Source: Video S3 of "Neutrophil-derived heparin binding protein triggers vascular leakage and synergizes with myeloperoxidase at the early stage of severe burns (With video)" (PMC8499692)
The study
The authors examine how blood vessels behave early after severe burns, and what neutrophil-derived proteins may contribute, using patient samples, cultured human endothelial cells, rats and live mouse imaging.

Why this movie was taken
It is the burn-injured condition, to be compared with a sham-operated mouse (37°C water). Male C57BL/6 mice were anaesthetised, given a full-thickness scald over 20% of the body surface (boiling water, 10 s) and rehydrated with Ringer's solution. A flap of abdominal skin was freed and viewed live on a Zeiss LSM 900 confocal microscope. Red is Texas Red dextran (70,000 MW), a plasma tracer injected through the tail vein. Single panel. The legend gives a 40-minute shot, from 5 h 40 min to 6 h 20 min after the burn; that range is printed in the last frame but not in the first, so it is unsure whether the opening frames belong to the same period. Many frames are repeats. Scale bar 50 µm.

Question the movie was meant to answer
Where is the plasma tracer in the skin hours after a burn, and does its distribution change during imaging?

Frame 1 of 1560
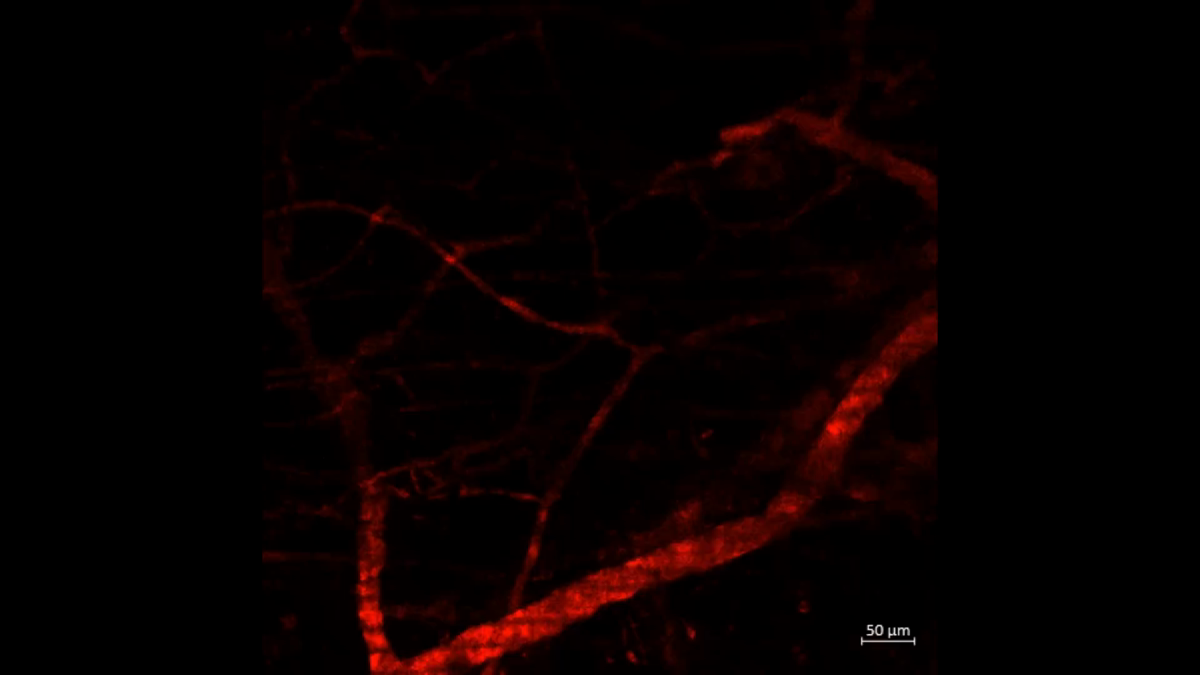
The skin's microcirculation is still carrying plasma here, and most of the tracer is inside vessels. A trunk roughly 25–30 µm wide, probably a venule, joins a narrower branch, while capillary-sized vessels form a loose mesh through the surrounding tissue. Endothelial cells line all of these vessels. Their junctions and glycocalyx normally let water and small solutes pass but hold back most albumin-sized molecules, and 70-kDa dextran is close enough to albumin in size to report on that barrier. In other inflamed tissues, junctions open mainly in postcapillary venules, and plasma protein then draws fluid out as oedema. The experiment asks whether a burn does this hours later, perhaps with help from neutrophil proteins.

In this frame the dextran fills the larger lumens with fairly sharp edges, and much of the tissue between vessels is dark, so the barrier is holding over most of the field. The mottled, banded lumen probably reflects red cells, which exclude dextran, passing during the scan. Faint patchy signal lies beside the trunk, mostly on the side facing the mesh. It could be early leakage, tracer taken up by perivascular cells, or deeper vessels out of focus. One frame cannot separate these, and its time after the burn is uncertain.

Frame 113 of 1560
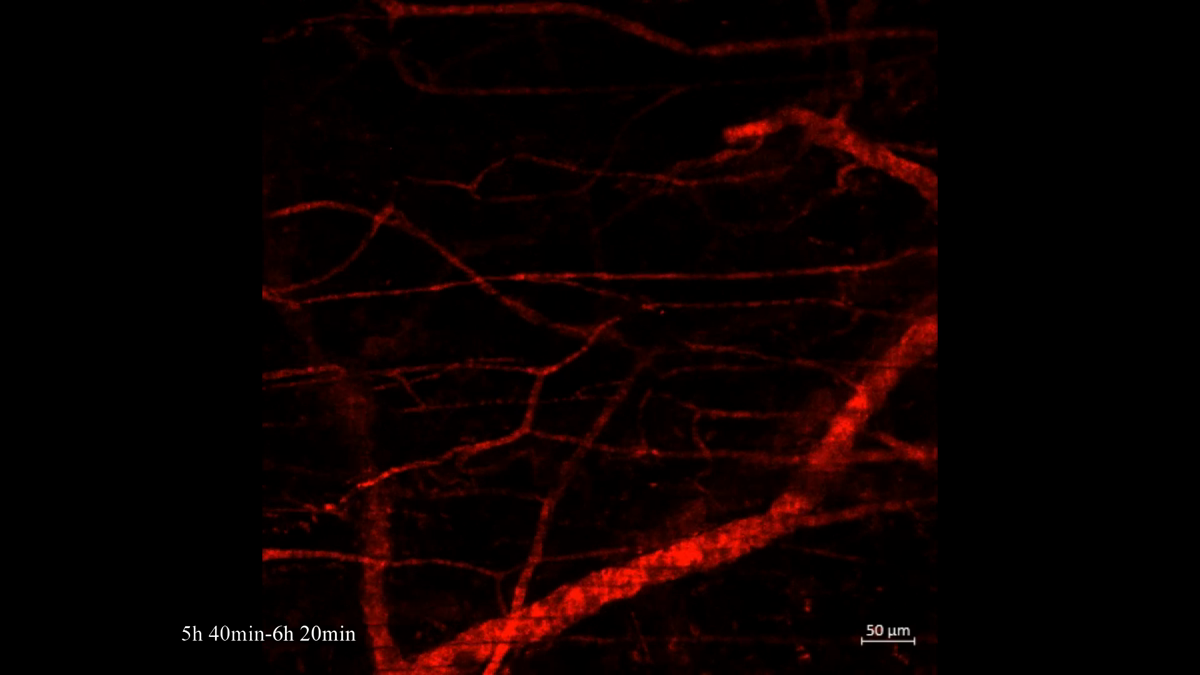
The endothelium is still holding most dextran in the vessels: tissue between them stays nearly dark, and the patch of haze beside the trunk keeps its extent and almost the same brightness. Progressive leakage should build up there, so this weakens that reading of the patch, though it does not rule out earlier leakage.

Long, nearly parallel capillaries with short cross-links now carry tracer across the field. This layout is typical of skeletal muscle, so they probably supply the panniculus carnosus, the thin muscle sheet of mouse skin. Most appeared together early on, then sharpened gradually and were joined by others, while parts of the first mesh and the side venule blurred or dimmed. A shift in focal depth explains this better than capillaries opening to flow. Gaps in their tracer columns are probably red cells in single file; in the long capillary they change from scan to scan, so its blood is moving.

The 5 h 40 min–6 h 20 min label appears almost at once over the same vessels, so the opening frame belongs to this recording. If the 40 minutes are spread evenly, a new scan comes about every 6 s, and this interval lasts about 3 minutes.

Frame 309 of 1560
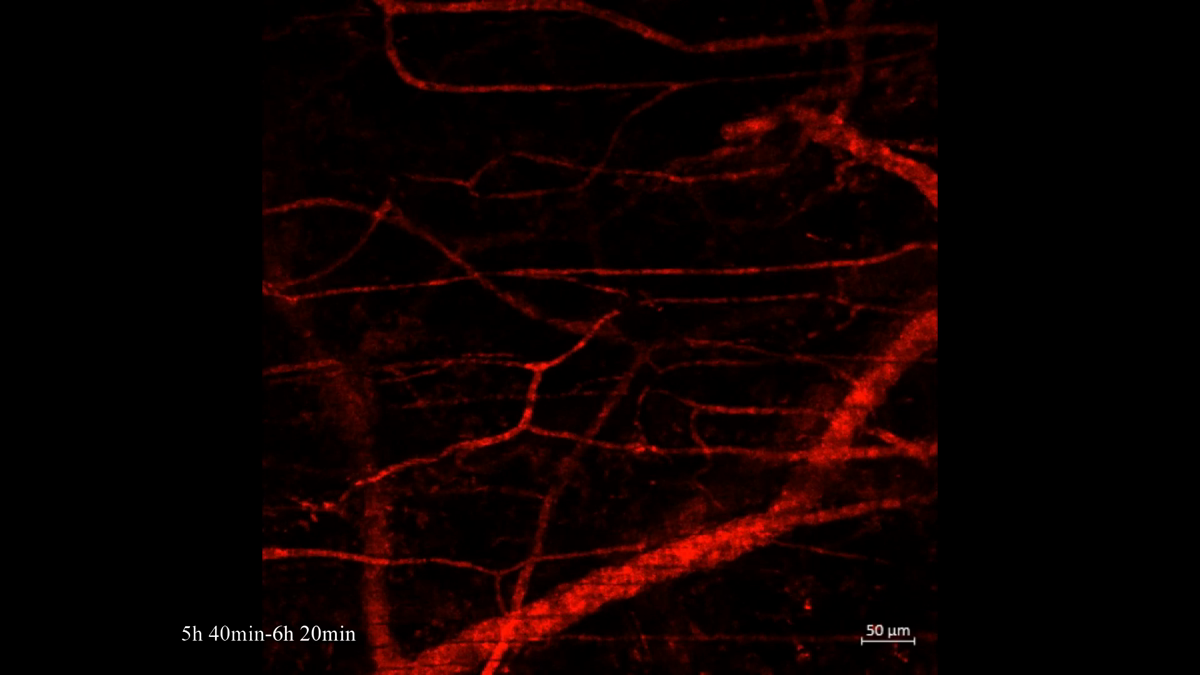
The tissue between the vessels is beginning to fill, slowly and without a sharp front. Between the U-shaped and main crossing capillaries, and in the next gap away from the trunk, the faint signal rises steadily by roughly a third or more from a very low start, and hazy tissue covers more of the field. Dextran crossing the endothelium would do this. The trunk and capillaries brighten too, however, and the plane is drifting into the capillary layer, so leakage this small is only a possibility.

Blood flow is uneven. For much of the interval, the gaps in the main crossing capillary beyond the fork hold their places from scan to scan, so its blood is almost still for nearly 3 minutes. They then reshuffle suddenly as flow resumes, while gaps in the long capillary keep changing. A blood cell lodged downstream or a brief fall in feeding pressure could cause the pause; neither is shown.

A looping vessel gains signal first at its bend, then along its length, and the forked capillary becomes more continuous, while the oblique branch off the trunk and the blunt end of the upper venule dim. These opposite changes still suit continued focal drift.

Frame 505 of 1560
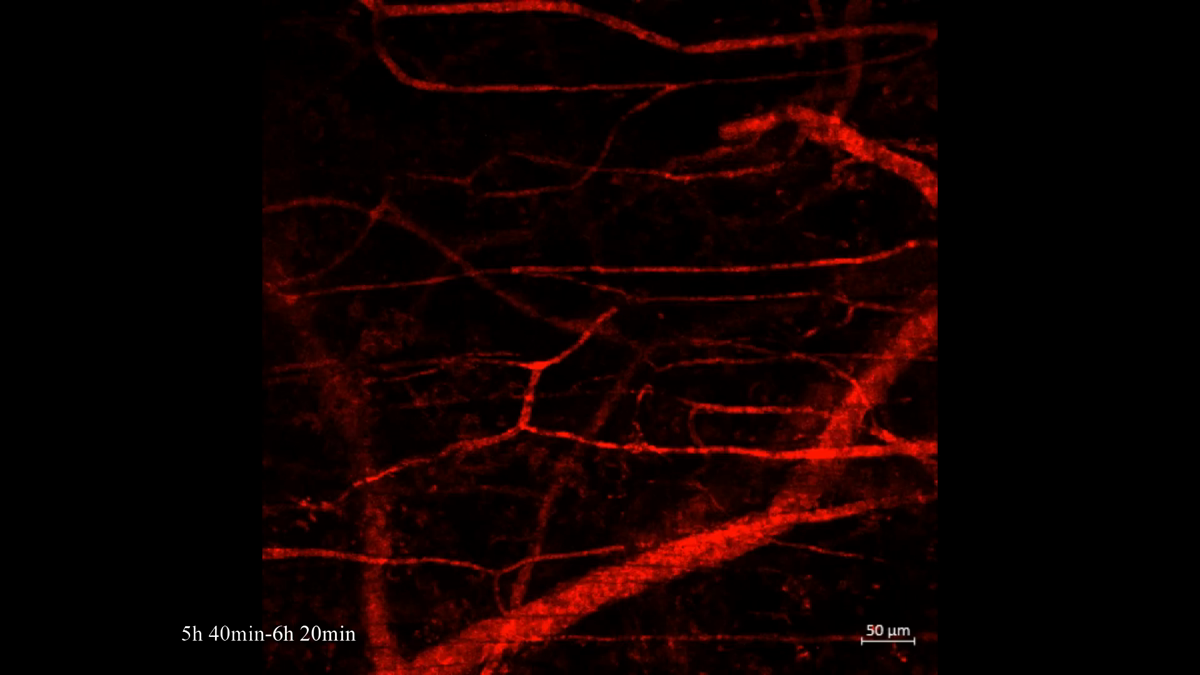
Dextran is probably building up in the tissue. The space between the U-shaped and main crossing capillaries becomes roughly half as bright again, the next gap doubles from a low level, and hazy tissue spreads over more of the field, while the trunk's own signal rises only slightly. The increase is smooth and widest near the trunk, as a diffuse leak would be, with no single front. Focal drift may contribute.

Faint specks and small rounded patches also become clearer below the forked capillary, near the side venule and beyond the trunk. Perivascular macrophages may be taking up tracer, but in mouse ear skin such cells capture circulating dextran even without injury (PMC4961461), so the specks alone do not prove leakage; they could also be coming into focus.

The capillary crossing the trunk becomes brighter, and a curved capillary sharpens where it seems to pass over the trunk, while the oblique branch and upper side venule fade. This fits the optical plane moving further into the capillary layer. In the main crossing capillary beyond the fork, the tracer gaps freeze again for about a minute and then move on, so its flow pauses a second time.

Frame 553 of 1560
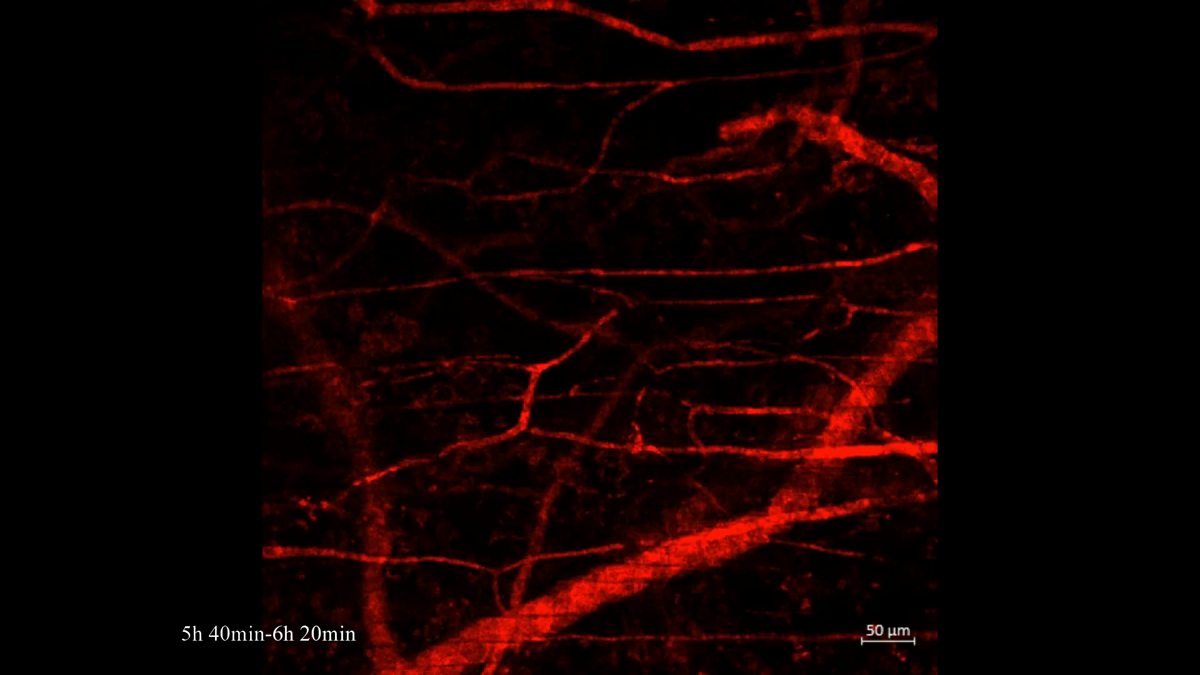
The tissue haze keeps creeping up, by roughly a tenth to a quarter beside and between the crossing capillaries over this short interval, without a visible front. Most other tissue stays dark. A slow leak fits the steadiness better than any burst, though depth may contribute. The small rounded patches beyond the trunk and near the side venule keep their places, which suits fixed structures such as perivascular cells holding tracer, though their identity remains unproven.

The capillaries vary more. Tracer gaps along the U-shaped capillary hold almost still at first, then begin to rearrange at every scan, probably because blood starts moving through it faster. The vessel crossing the trunk stays strongly filled there, while its link on the far side brightens and then fades again. A small twig on the central capillary gains signal early at its base, while the fork's filling fluctuates without a trend. These mixed, local changes suggest flow being redistributed among neighbouring capillaries more than a general rise in filling, and slight focal drift could contribute.

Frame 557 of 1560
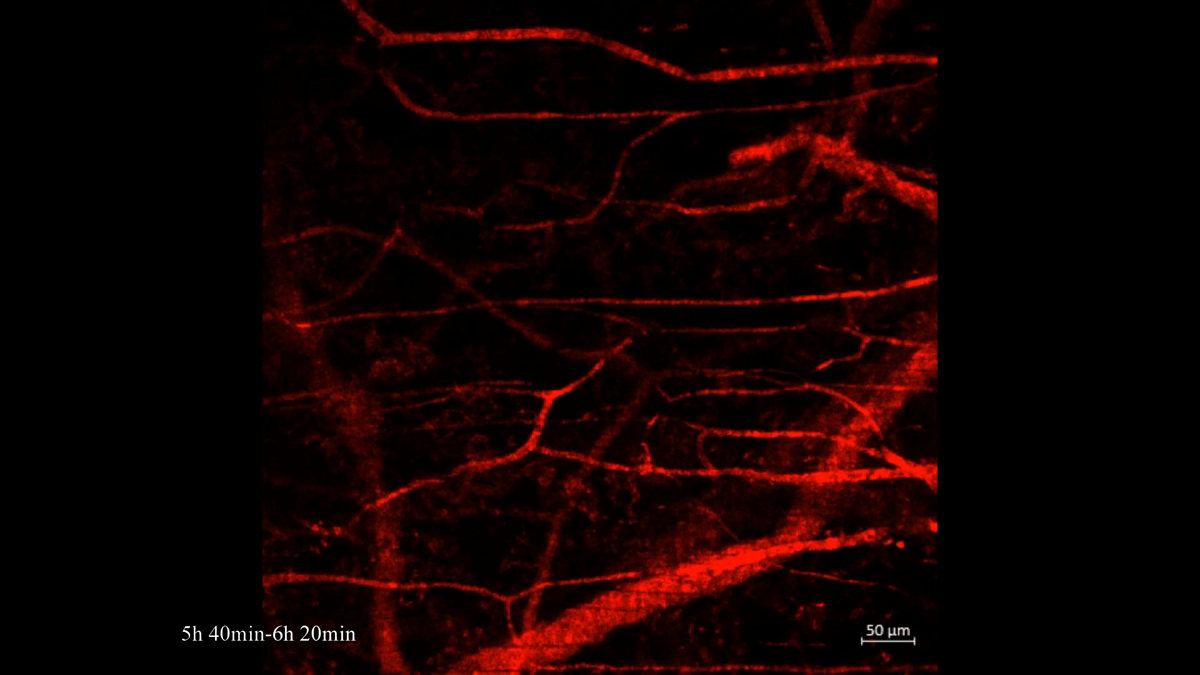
The living flap moves here: the whole vascular network shifts together by roughly 30 µm, mostly within the first half of the interval. Vessel spacing is almost unchanged, so the muscle has neither contracted locally nor swollen. A body movement or settling of the flap is likelier, though re-aiming the microscope is also possible.

The shift slightly changes depth as well. The upper venule and the trunk beyond its bend look softer, while the U-shaped capillary can now be followed across the trunk to a bright junction, where it meets the main crossing capillary. This supports capillaries converging in a layer separate from the trunk, rather than new vessels opening. The trunk's thin side branch loses continuity near its far end, leaving bright dots; red cells, a change of depth or a local obstruction could do this.

The haze at the bend and the rounded patches move with the vessels, so they belong to the tissue. The haze near the crossing capillaries brightens in a single step with the shift. That is too abrupt for leakage, so this step reflects depth and says nothing about the slower build-up.

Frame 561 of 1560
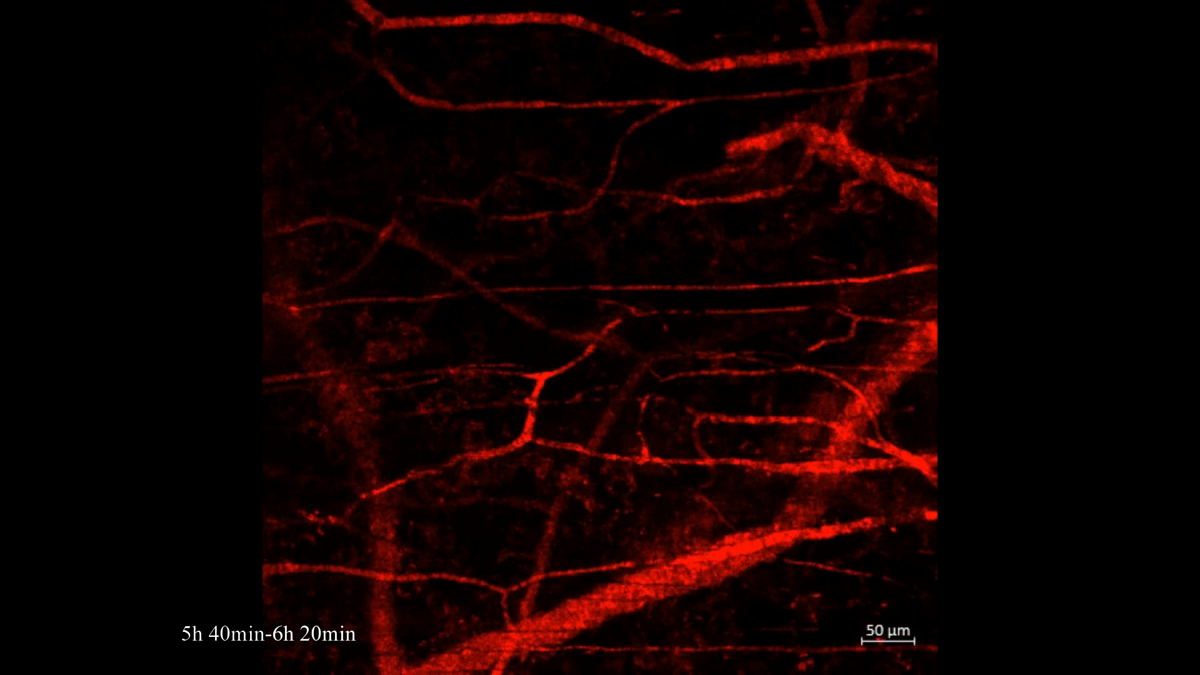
The flap springs back: the network moves about 10–20 µm in the opposite direction, undoing roughly half of the last shift in one early step, and then holds almost still. A jolt followed by recoil points to a body movement, such as a gasp or twitch, rather than settling, muscle shortening or oedema, and makes re-aiming of the microscope less likely.

The convergence of the trunk and the side venule is clearer again, so the two probably belong to one draining tree. On the trunk's thin side branch, the bright dots seen at its far end have mostly gone, though the gap there remains. That suits short plasma segments passing between blood cells, or a change of depth, better than tracer fixed outside the wall.

The haze among the crossing capillaries, which had brightened with the jolt, dims again as the flap returns. Dextran in tissue would not leave within seconds, so both steps reflect depth. The interval is too brief to show whether slow leakage continues.

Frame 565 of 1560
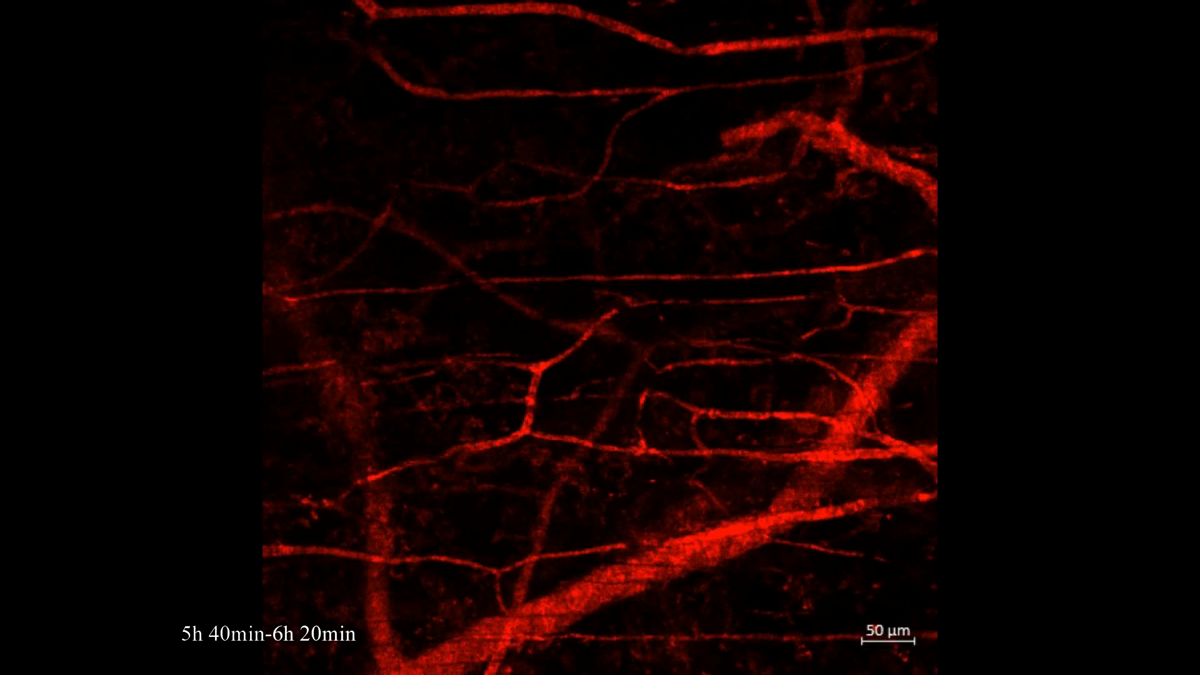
The flap continues its recoil, moving another 5–15 µm back, so the middle and lower vessels are almost where they lay before the jolt. The gap between the crossing capillary and the trunk narrows by several micrometres, but vessels scanned at the same moment move alike on both sides of the field. The uneven shift is therefore probably movement during a line-by-line scan, and it is no sign of muscle shortening or of a real change in spacing.

The U-shaped capillary now has a tracer-filled link to the short upright capillary beside it, where only a broken stub showed before. A segment so short could refill with plasma once a red cell clears it, or tilt into focus. Either way it was probably an existing vessel, since capillary sprouting takes many hours to days.

The haze among the crossing capillaries falls slightly further as the flap returns, so it is following depth here. This step is too short to test for leakage.

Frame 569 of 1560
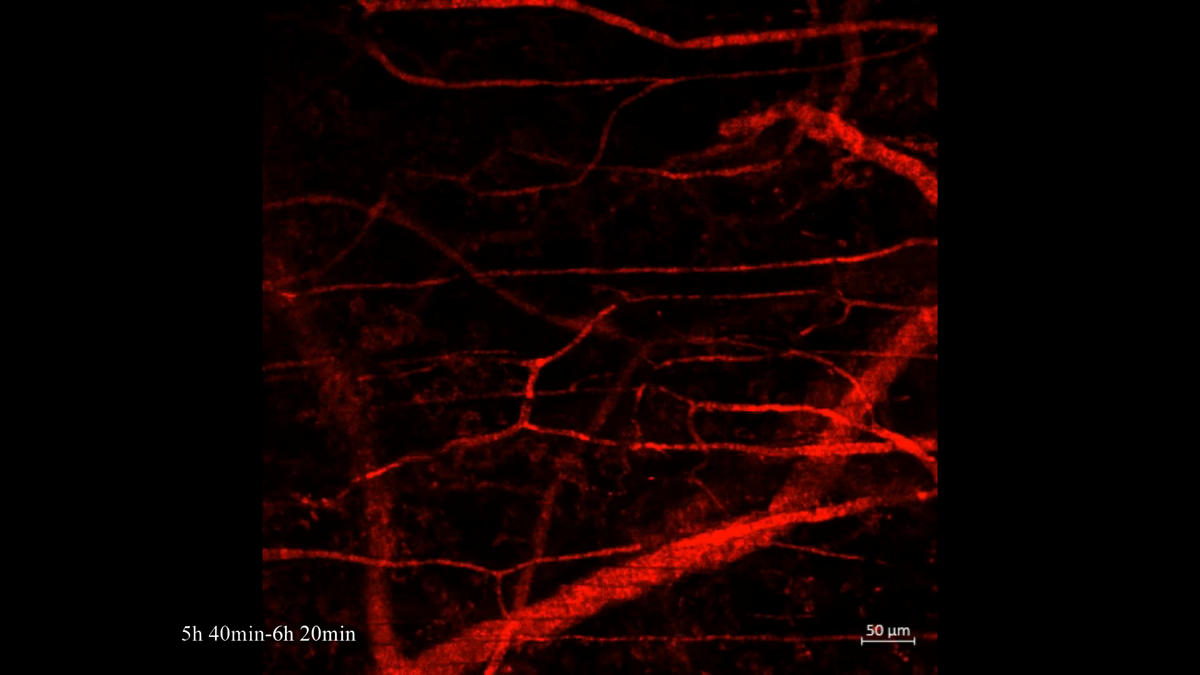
The flap completes its recoil and overshoots its former place by only a few micrometres, so the whole excursion lasts roughly 20–30 s if the scans are evenly spaced. The upper capillaries still move about 7–10 µm away from the trunk while the lowest muscle capillary shifts slightly the other way. Both sides of the field do this alike, row by row, so it is probably movement caught during the scan, and neither oedema nor stretching of the tissue is needed.

The U-shaped capillary stands out more sharply where it crosses the trunk, and can be followed to its junction beyond, as the trunk behind it dims. A thin capillary passing the fork also becomes more continuous. Both suit the optical plane moving into the capillary layer. The short upright capillary and its newly seen link break up again, so that filling was brief; passing red cells or tilt could explain it.

The haze is back near its level before the jolt, while a faint signal between the long capillary and the short branched one near the trunk remains. Extravasated dextran could lie there, but this step alone does not show it accumulating.

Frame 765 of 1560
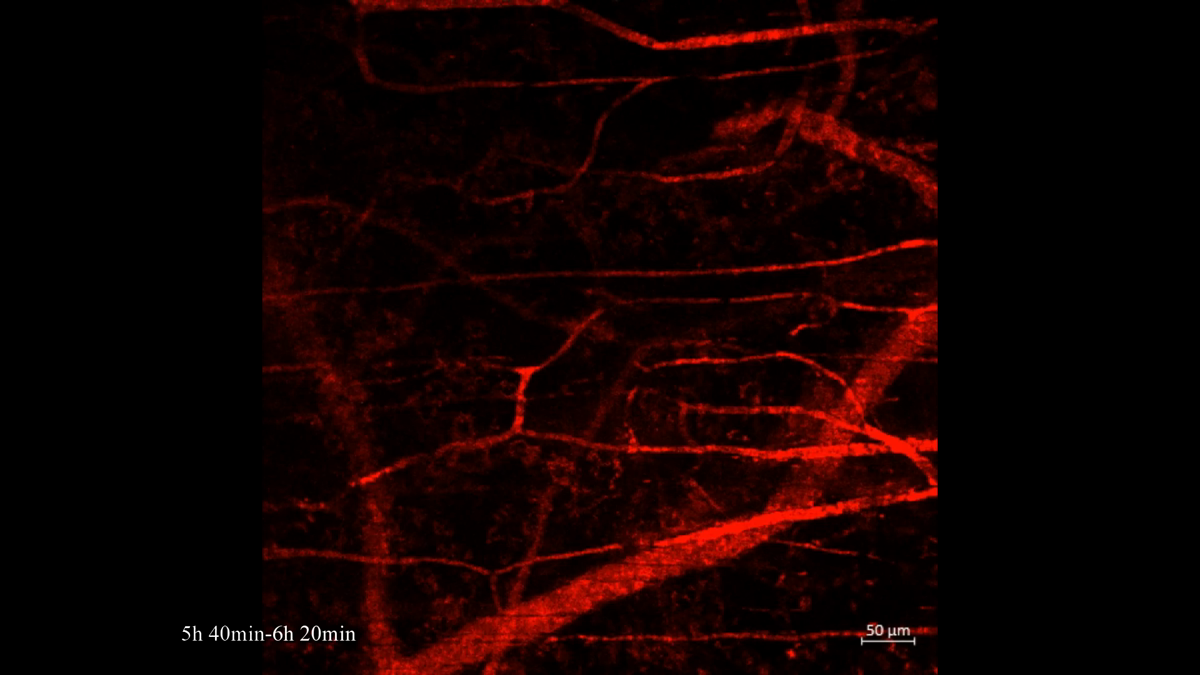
Dextran is escaping into the tissue around the crossing capillaries. Over this longer interval the space between the U-shaped and main crossing capillaries brightens by roughly 60%, the next gap about doubles, and the tissue beyond the trunk rises too, while the trunk itself is no brighter. The rise is smooth and diffuse, with no sharp front, so many small leaks or slow transport across venules and capillaries fit better than one rupture. Drifting focus may add to it. Specks and small ring-like profiles also become clearer, perhaps perivascular cells holding tracer.

Flow meanwhile changes among the capillaries. In the long capillary and its neighbour, the gaps stop reshuffling and begin to creep or stand still, so their blood is almost stagnant. In the U-shaped and main crossing capillaries, gaps still change at every scan, so plasma is still being delivered there. A plug or low driving pressure could slow the first pair.

The oblique branch and side venule fade, probably with depth. A smooth, bright, narrow vessel now stands apart from the broader, mottled trunk; earlier notes probably merged two overlapping vessels here. They may be a paired arteriole and venule, but flow direction would be needed to tell.

